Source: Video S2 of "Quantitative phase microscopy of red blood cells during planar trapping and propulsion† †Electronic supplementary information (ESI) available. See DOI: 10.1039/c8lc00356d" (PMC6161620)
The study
The authors combine an optical waveguide chip, whose evanescent field exerts small forces (about 10 pN) on cells at its surface, with reflection-type interference microscopy. They use it to measure living human red blood cells, from healthy volunteers and diluted in isotonic sucrose, with the trapping laser off and on.

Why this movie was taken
It is the phase version of an interferometric recording (Video S1). Phase was recovered by Fourier transform, with numerical refocusing described for each frame. One cell is shown, without any stain; phase was computed only for this cell. Colour is phase in radians (bar 0 to 4): higher means a longer optical path, set by thickness and refractive index. The two red horizontal lines mark the waveguide (stated as 3 µm wide). The printed label gives the state of the 1070 nm trapping laser: off for about the first 14 s, then on until 40 s. Frames are probably about 0.33 s apart. Axis units are not stated, probably pixels; no scale bar.

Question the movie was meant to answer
Does the cell's position, shape or phase distribution differ between laser off and laser on, and if so how?

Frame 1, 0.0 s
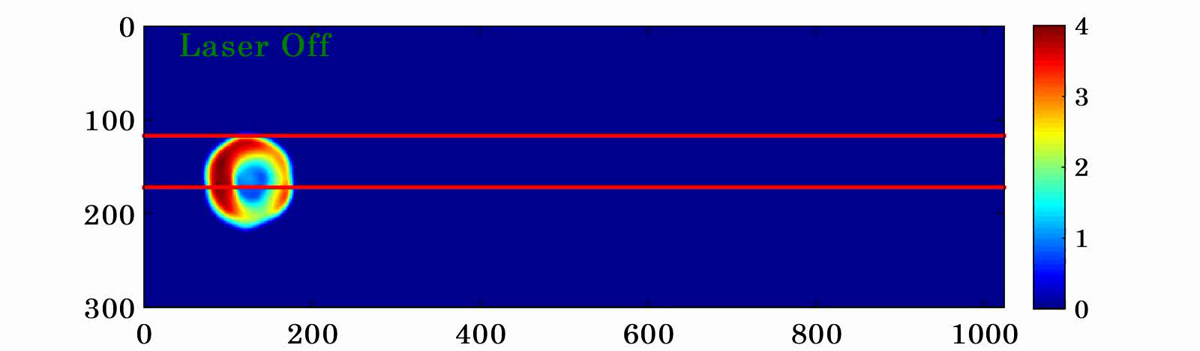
The system is a single human red blood cell, essentially a bag of concentrated haemoglobin with no nucleus or organelles. Its lipid bilayer is tied to a spectrin-actin network, and surplus membrane relative to volume lets it rest as a biconcave disc and bend under piconewton forces, as it must in capillaries. Haemoglobin raises the refractive index above that of the sucrose, so if it is evenly mixed, phase mainly maps cell thickness.

With the laser off, this cell keeps that discocyte form: a thick rim of roughly 2 to 4 rad surrounds a dimple near 1 rad. The rim is uneven, thickest on the side away from the open stretch of waveguide and thinnest on the part lying off the guide. The cell may be slightly tilted or naturally asymmetric, though residual refocusing error could contribute. Judged against the 3 µm guide, it is about 5.5 µm across, small for a typical 7 to 8 µm red cell. It straddles one guide edge, with roughly half its width outside, so nothing has yet centred it.

The experiment will test whether the evanescent field, which reaches only a fraction of a micrometre into the medium, draws the cell onto the guide, pushes it along, or deforms it.

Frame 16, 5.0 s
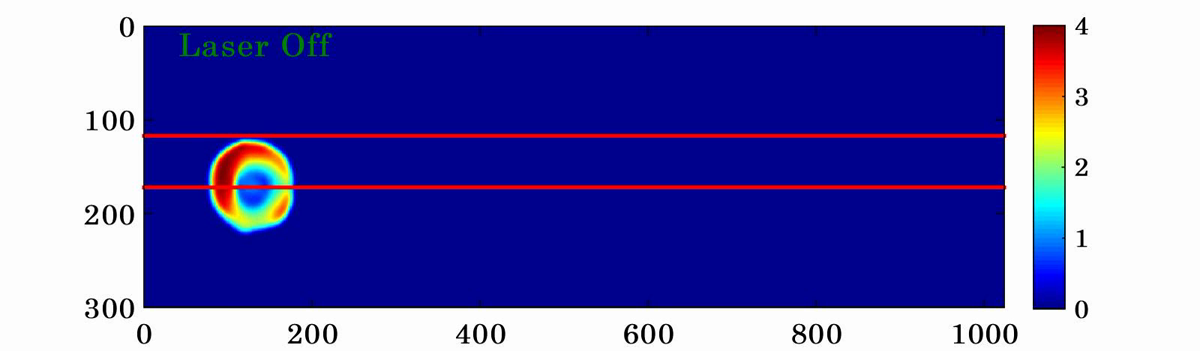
With no optical force on it, the red cell stays a discocyte and simply jitters in place, which sets the baseline for the laser. It has drifted about a quarter of a micrometre farther off the guide, so its upper margin now sits just inside the far guide edge and it still straddles the near one. Brownian motion or weak residual flow could easily do this in 5 s.

The thick crescent, the thin rim off the guide and a smaller thick patch beside it persist throughout. This favours a lasting asymmetry or tilt over frame-to-frame refocusing error, though a constant bias remains possible.

The thin off-guide margin alternates between pointed and blunter, and the dimple phase dips slightly around 3–4 s, then partly recovers. A soft spectrin-backed membrane is known to flicker thermally, with a debated ATP-dependent part. Some of this variation probably reflects flicker or small tilts, but refocusing could mimic it, so it is not a shape transition.

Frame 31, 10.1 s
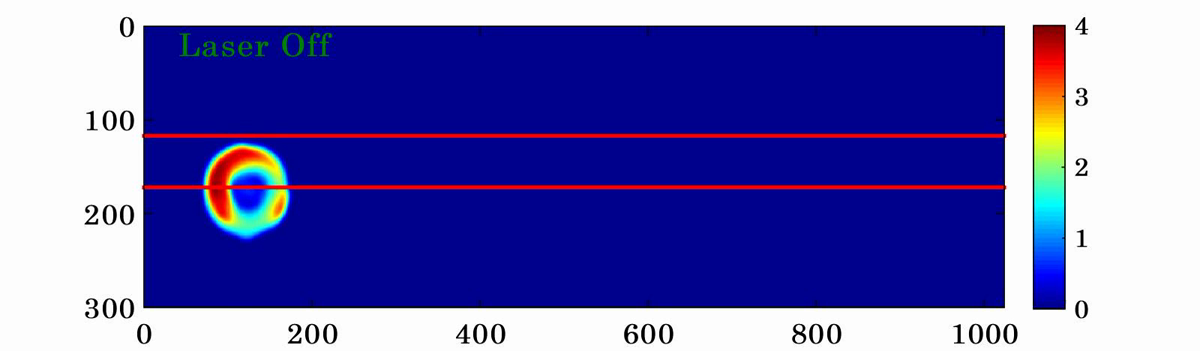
Still free of optical force, the red cell wanders without being captured, and its reversals weaken the idea of a steady current. By about 7.4 s it edges back until its upper margin meets the far guide edge, then moves away again, ending roughly 0.3 µm farther off the guide and a similar distance back along it. Brownian motion near the surface is the simplest cause, though fluctuating flow is possible.

The cell remains a discocyte of unchanged diameter. Its dimple falls from about 0.9 to 0.6–0.7 rad by 7.4 s and mostly stays low, and the off-guide rim ends thinner, with a blunt point. A deeper dimple or small tilt would fit, but phase taken from the companion interferogram (Video S1) at one fixed focus shows no such fall in the dimple. Refocusing or phase-offset drift is therefore the likelier source. The brief strengthening of the smaller thick patch near 6 s reverses, consistent with flicker. This laser-off variation must be exceeded before a later change can be credited to light.

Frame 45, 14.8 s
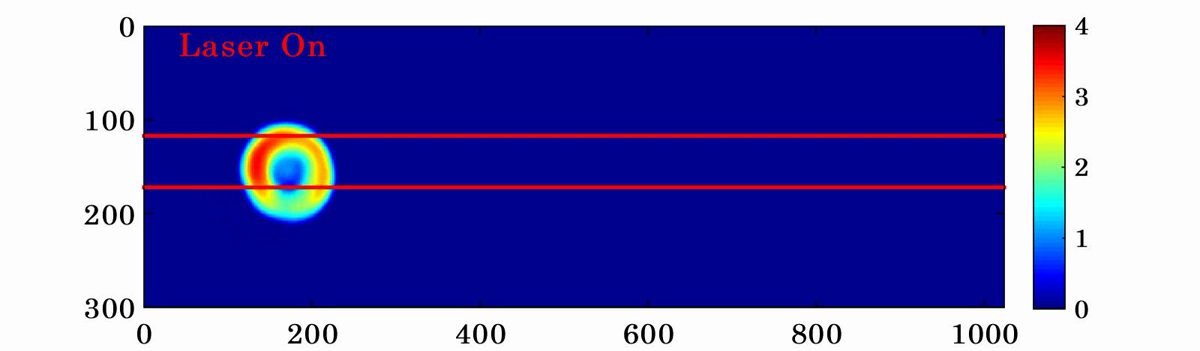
With the laser on, the evanescent field is now capturing and driving the red cell. Haemoglobin makes the cell optically denser than the sucrose, so the intensity gradient should draw it toward the guide while scattering and absorption push it along. The cell wanders slightly outward until 12.4 s, then shifts back. Between 13.1 and 14.1 s it jumps about 1 µm toward the guide axis, far beyond its earlier jitter. This sideways motion almost stops about 0.6 µm short of centre, while its advance along the guide builds to about 1.5 µm/s by 14.8 s. Neighbouring cells off the guide, visible in the companion interferogram, do not join this run, so bulk flow is an unlikely cause. The cell already advances at about 1 µm/s just before the label changes at 13.4 s, too steadily for its earlier jitter, so the label probably lags slightly.

The cell also changes form. It broadens by about 10% along the guide, its off-guide point rounds, its thick crescent thins from about 3.9 to 3.6 rad, and its dimple rises to about 1 rad. A tilted disc pulled level against the surface, or mild optical flattening, would look like this. The same rim thinning and broadening appear when the interferogram is read at one fixed focus, so refocusing alone is unlikely; the dimple level alone lies within the laser-off range.

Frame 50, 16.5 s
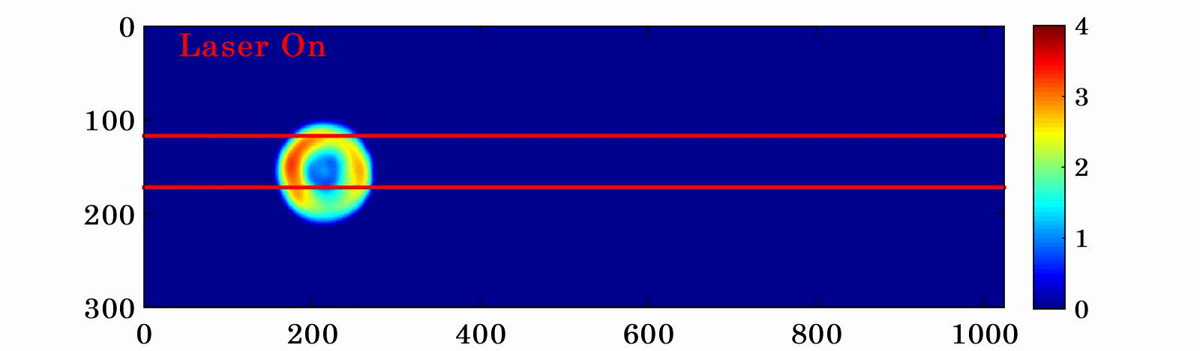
The evanescent field is now propelling a captured red cell, which travels about 2.4 µm along the guide at a nearly constant 1.4 µm/s, the speed it had reached by the end of the last interval. Inertia is negligible at this scale, so steady speed means that optical push and viscous drag balance. Drag on a disc this size is probably only tenths of a piconewton, even allowing for the nearby surface, so most of the ~10 pN force may act to hold the cell down.

The cell still rides 0.6–0.7 µm off the guide axis. Its uneven mass, surface friction or an asymmetric guided mode might keep it there.

The cell remains a discocyte, a little over 6 µm wide, but its trailing thick crescent eases from about 3.6 to 3.3 rad, and the dimple's low off-guide patch largely fills in to nearly 1 rad. This supports continued flattening of a tilted disc, though slow membrane relaxation or refocusing could contribute.

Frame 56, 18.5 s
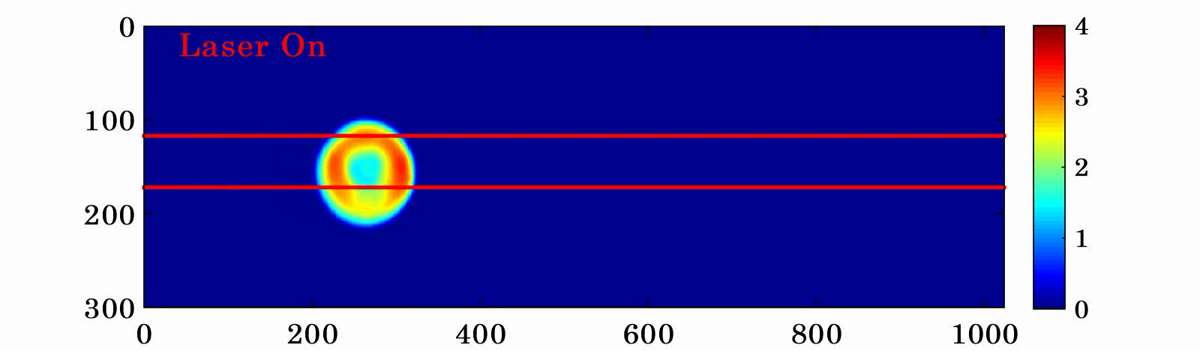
The evanescent field keeps driving the red cell at about 1.4 µm/s, still 0.6–0.7 µm off the guide axis. The new event is that its fore-aft asymmetry reverses. The leading rim rises steadily from about 2.8 to 3.4 rad, drawing level with the trailing crescent by 17.5–17.8 s and then exceeding it, while the trailing rim stays near 3.2. A permanent lopsidedness therefore no longer explains the thick crescent. The cell is probably pitching as optical push and surface drag act at different heights, or its fluid haemoglobin is being displaced forward beneath the compliant membrane.

The dimple climbs from about 1.0 to 1.4 rad, the off-guide rim also rises, and the cell widens about 7% across the guide. Haemoglobin cannot increase within 2 s, so part of this general rise is probably a phase-offset or refocusing change. The companion interferogram read at one fixed focus still gives the reversal, a smaller dimple rise to about 1.0 rad, and a summed phase only about 10% higher. A shallower dimple, thinner overall rim and wider outline at nearly constant summed phase are what a flattening or levelling disc should show, so the flattening reading survives, with its size uncertain.

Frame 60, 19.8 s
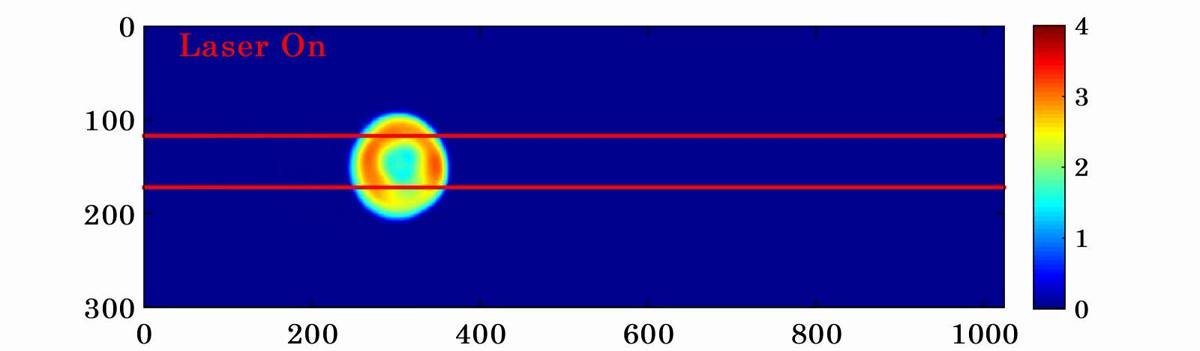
The red cell is now being drawn the rest of the way onto the guide, so its lateral capture had stalled, not finished. Its offset from the axis shrinks steadily from about 0.7 to 0.3 µm, while forward travel quickens from roughly 1.1 to 1.8 µm/s. That pairing makes sense if more of the cell is entering the strongest part of the evanescent field, where both the inward pull and the forward push should be larger. A fixed off-axis resting position, as I suggested earlier, now looks unlikely; temporary surface drag or adhesion is one possible cause of the pause.

The cell stays a discocyte of nearly constant size, but its leading rim narrows and eases from about 3.4 to 3.2 rad, and the thick arm along its leading, off-guide side fades. The dimple sits slightly forward as a result. Last interval's forward shift was therefore partly transient, probably reflecting small changes in tilt or membrane shape. The dimple's fluctuations, around 1.4–1.6 rad, show no clear trend.

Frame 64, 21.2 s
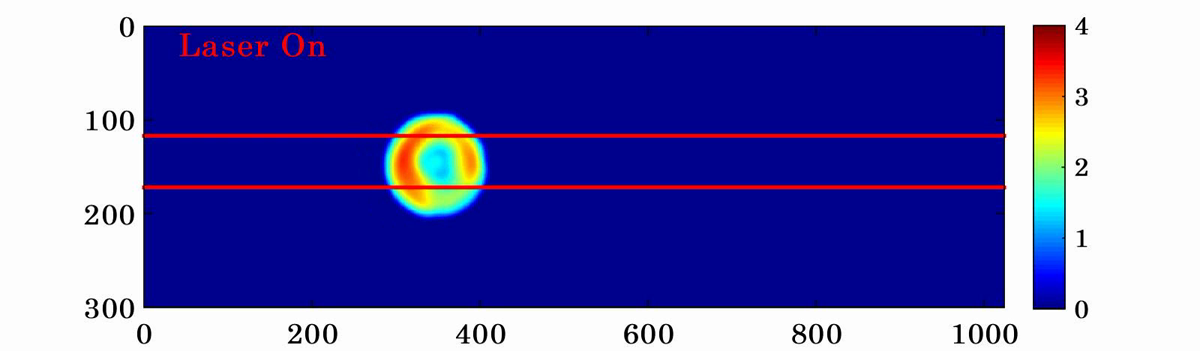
The evanescent field continues to propel the red cell near the guide axis, but the cell's fore-aft asymmetry has swung back. Its trailing crescent rises from about 3.2 to 3.4 rad while its leading rim drops from about 3.2 to 2.9, recovering slightly at the end. Because opposite rims change in opposite directions, a uniform phase offset cannot explain it. The companion interferogram shows the same swing at one fixed focus, so frame-by-frame refocusing is not needed either. The disc is probably rocking in pitch as optical push and surface drag vary, or redistributing fluid haemoglobin beneath its compliant membrane. The forward-heavy state at 18.5 s was therefore temporary, not a settled effect of propulsion.

The dimple eases from about 1.6 to 1.4 rad, lowest on its leading side, and the rim's leading, off-guide part thins by about 0.4 rad. The rear-heavy pattern recalls the laser-off cell, but the form does not: the outline is still about 10% broader, and the rim stands only about 1.7 rad above the dimple against about 2.7 with the laser off.

The cell advances about 2.4 µm, averaging 1.8 µm/s but unevenly, perhaps through intermittent surface friction. It slips slightly outward, then returns to about 0.2 µm off axis, so centring has nearly levelled off.

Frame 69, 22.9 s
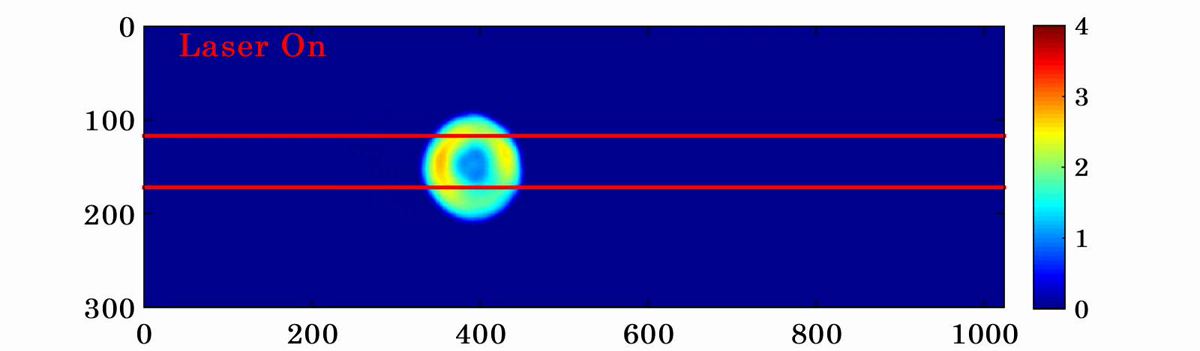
The evanescent field keeps propelling the red cell, but more slowly, about 2.4 µm at an average 1.4 µm/s against 1.8 before. After a quick first step it settles near 1.3 µm/s as it slips outward to roughly 0.35 µm off axis. Weaker overlap with the field would explain that pairing, although the slip is within its earlier jitter and surface drag could also slow it.

The discocyte is losing its fore-aft lopsidedness. Its trailing crescent falls from about 3.4 to 2.8 rad while its leading rim drops only from 3.0 to 2.6, perhaps because the disc is levelling out. The dimple also falls, from about 1.4 to 1.1 rad with a partial rebound between.

The cell lengthens a few percent across the guide and narrows slightly along it, too little added area to balance such a general phase loss. At one fixed focus the companion interferogram also loses about a sixth of the cell's summed phase here, so refocusing is not the main cause. An intact cell should not release haemoglobin this fast, so a shifting phase background or measurement scale is likelier, but unproven. The rim stands only about 1.5 rad above the dimple, well below the laser-off 2.7, so the flatter phase profile persists.

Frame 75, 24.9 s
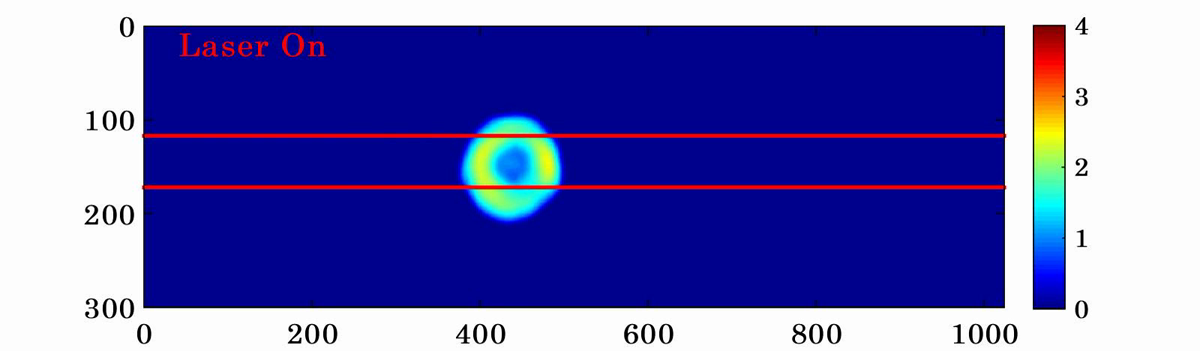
The evanescent field still drives the captured red cell at about 1.3 µm/s, carrying it another 2.6 µm while it stays roughly 0.4 µm off the guide axis. Push and drag therefore remain nearly balanced, without further centring.

The cell's phase falls in a step: between 23.2 and 23.5 s both rims and the dimple lose about 0.3 rad each, with little change in outline, continuing the decline of the last interval. An intact cell should not lose that much haemoglobin in a third of a second, and a loss shared so evenly looks like a changed phase offset. In the companion interferogram the cell is then passing a neighbour beyond the far guide edge, about 6 µm away centre to centre, whose diffraction rings may disturb the local phase background. The step also appears there at one fixed focus, so refocusing is not its main cause.

The leading rim then recovers from about 2.3 to 2.5 rad, while the trailing rim stays near 2.4 and the dimple near 0.95. The cell has thus become slightly forward-heavy again, consistent with renewed pitching or haemoglobin redistribution rather than the settled levelling I suggested. By 24.9 s its leading, off-guide margin has straightened, perhaps from the same tilt or local membrane bending. It remains a discocyte.

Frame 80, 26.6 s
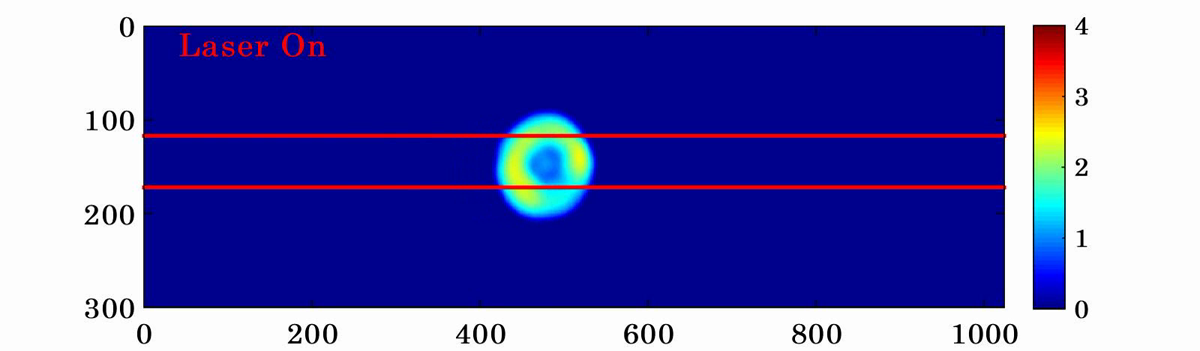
The evanescent field keeps the red cell moving at a steady 1.3 µm/s or so, carrying it about 2.1 µm, while the cell slips inward from roughly 0.4 to 0.25 µm off the guide axis. Much of that inward slip falls between 25.2 and 25.5 s. The cell does not clearly speed up afterwards, so small changes in field overlap probably do not set its speed, as I suggested earlier; gap height or surface friction may matter more.

The straightened leading, off-guide margin rounds out by 25.5–25.9 s, so the change was reversible; a bend or tilt of an elastic membrane would fit, though a thin edge slipping below the measurement would look similar. The trailing rim recovers slightly, from about 2.35 to 2.45 rad, while the leading rim stays near 2.5, removing most of the forward-heavy bias.

The leading thick patch then shortens and shifts away from the off-guide side, as the trailing crescent extends toward it. This might be slight in-plane rotation, but an off-centre push along the guide should turn the cell the other way, so changing tilt seems likelier. The dimple stays near 1.0 rad: still a discocyte.

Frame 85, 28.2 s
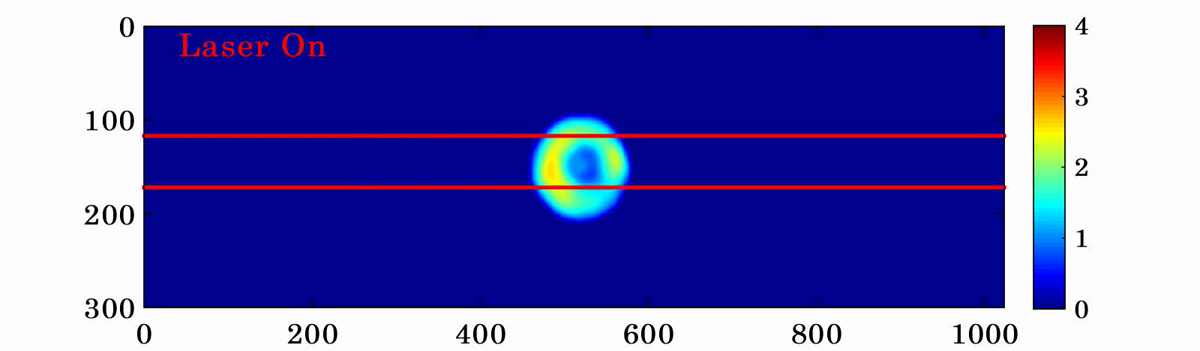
The evanescent field keeps propelling the red cell while its fore-aft asymmetry swings back toward the rear again. The trailing crescent rises from about 2.4 to 2.7 rad, most clearly after 27.6 s, while the leading patch fades from about 2.5 to 2.2 and the leading side of the dimple becomes its lowest part. Opposite changes across a cell of nearly constant outline cannot come from a uniform phase offset. This is the second such return, after that at 21.2 s, so the disc probably keeps rocking in pitch under fluctuating push and surface drag; haemoglobin shifting beneath the membrane or refocusing error remain possible. The swings are too few to call periodic.

The cell advances about 2.3 µm, slightly faster at roughly 1.4 µm/s, although it ends no closer to the guide axis, at about 0.3 µm. This again suggests that small lateral shifts do not set its speed. It remains a discocyte with a dimple near 0.8 rad.

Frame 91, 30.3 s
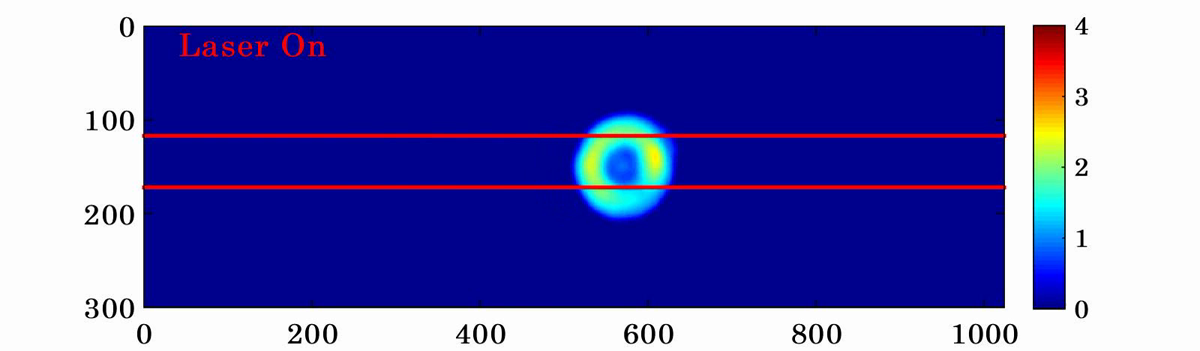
The evanescent field keeps propelling the red cell at a fairly even 1.0–1.5 µm/s, about 2.5–2.9 µm in all, while it stays about 0.3 µm off the guide axis. Its outline seems to leap about 0.7 µm in the last third of a second, but its ring in the companion interferogram advances only about 0.5 µm. Most of the apparent jump therefore comes from the leading edge brightening, not from a release of surface friction.

The rear-heavy bias fades. After a one-frame dip, the trailing crescent eases from about 2.65 to 2.3 rad, and it does so at one fixed focus too, so the disc is probably pitching back toward level. The leading rim brightens to about 2.5 rad only in the final frame. The fixed-focus reading shows no such rise, so this brightening is probably a refocusing or offset error rather than forward pitching.

At 28.6 s the leading, off-guide margin dents inward, then rounds out over about a second. The same side straightened at 24.9 s. The dent coincides with a one-frame dip in phase across the cell, so loss of a thin edge from the measurement is as likely as a local elastic bend. The dimple stays near 0.8–0.9 rad, so the cell remains a discocyte.

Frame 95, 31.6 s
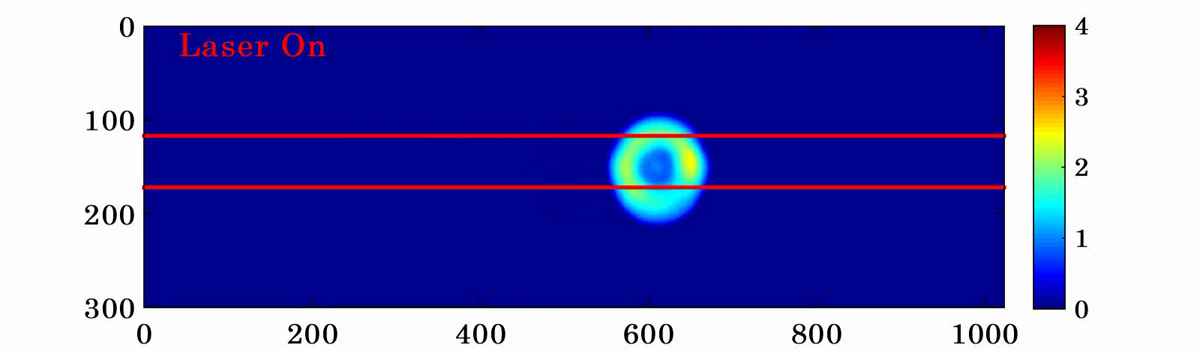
The evanescent field keeps propelling the red cell, about 2.2 µm at an average 1.7 µm/s, a little faster than the 1.3 µm/s or so of most recent intervals. The cell stays 0.3–0.45 µm off the guide axis, so speed and centring still do not go together.

Rim and dimple appear to thin together by 30.6 s and have largely recovered by 31.3 s, apart from the trailing rim. The dimple goes from about 0.9 to 0.7 and back to 0.9 rad, the leading patch from 2.5 to about 2.1 and back to 2.6. The companion interferogram read at one fixed focus shows neither the dip nor the recovery, so this shared swing is very probably phase offset or refocusing, not haemoglobin movement.

The trailing rim does fall in both readings, from about 2.3 to 2.1 rad, leaving the discocyte forward-heavy, as renewed pitching could produce. Its leading, off-guide margin straightens slightly at 30.9 s and rounds by 31.3 s. This third such episode again falls at low phase, which favours a thin edge dropping out of the measurement over a true elastic bend.

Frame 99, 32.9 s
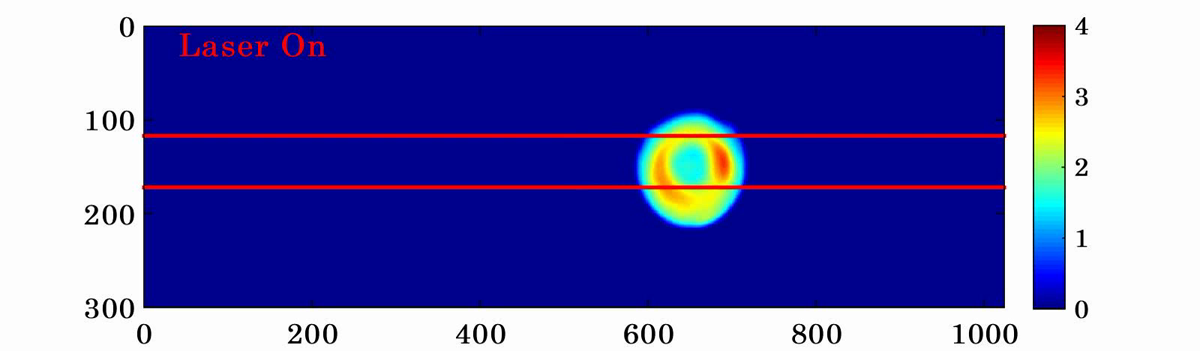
The evanescent field keeps propelling the red cell, about 2.2 µm at a steady 1.6 µm/s, while it stays 0.4–0.5 µm off the guide axis. The companion interferogram shows it drawing alongside a neighbouring cell on the off-guide side, under 6 µm away centre to centre by 32.9 s.

Phase appears to rise across the cell. The leading rim goes first, from about 2.5 to 2.8 rad by 31.9 s, while the trailing rim barely changes. After 32.3 s the rise is shared, with the leading rim reaching about 3.3 rad, the trailing rim 3.0 and the dimple 1.5, and the outline looks 8–9% broader. Water uptake would dilute haemoglobin rather than add phase, and flattening could not raise rim and dimple together. At one fixed focus, with the background taken close around the cell, the interferogram gives an almost unchanged rim, dimple and outline. The rise is therefore very probably an error in refocusing or phase offset, perhaps worsened by the neighbour's overlapping diffraction rings, and not a change in the cell.

The slight forward-heavy bias does persist in both readings, consistent with a lasting pitch. A shallow dent in the leading margin near the far guide edge, seen by 32.6 s, may belong to the same disturbance. The cell remains a discocyte.

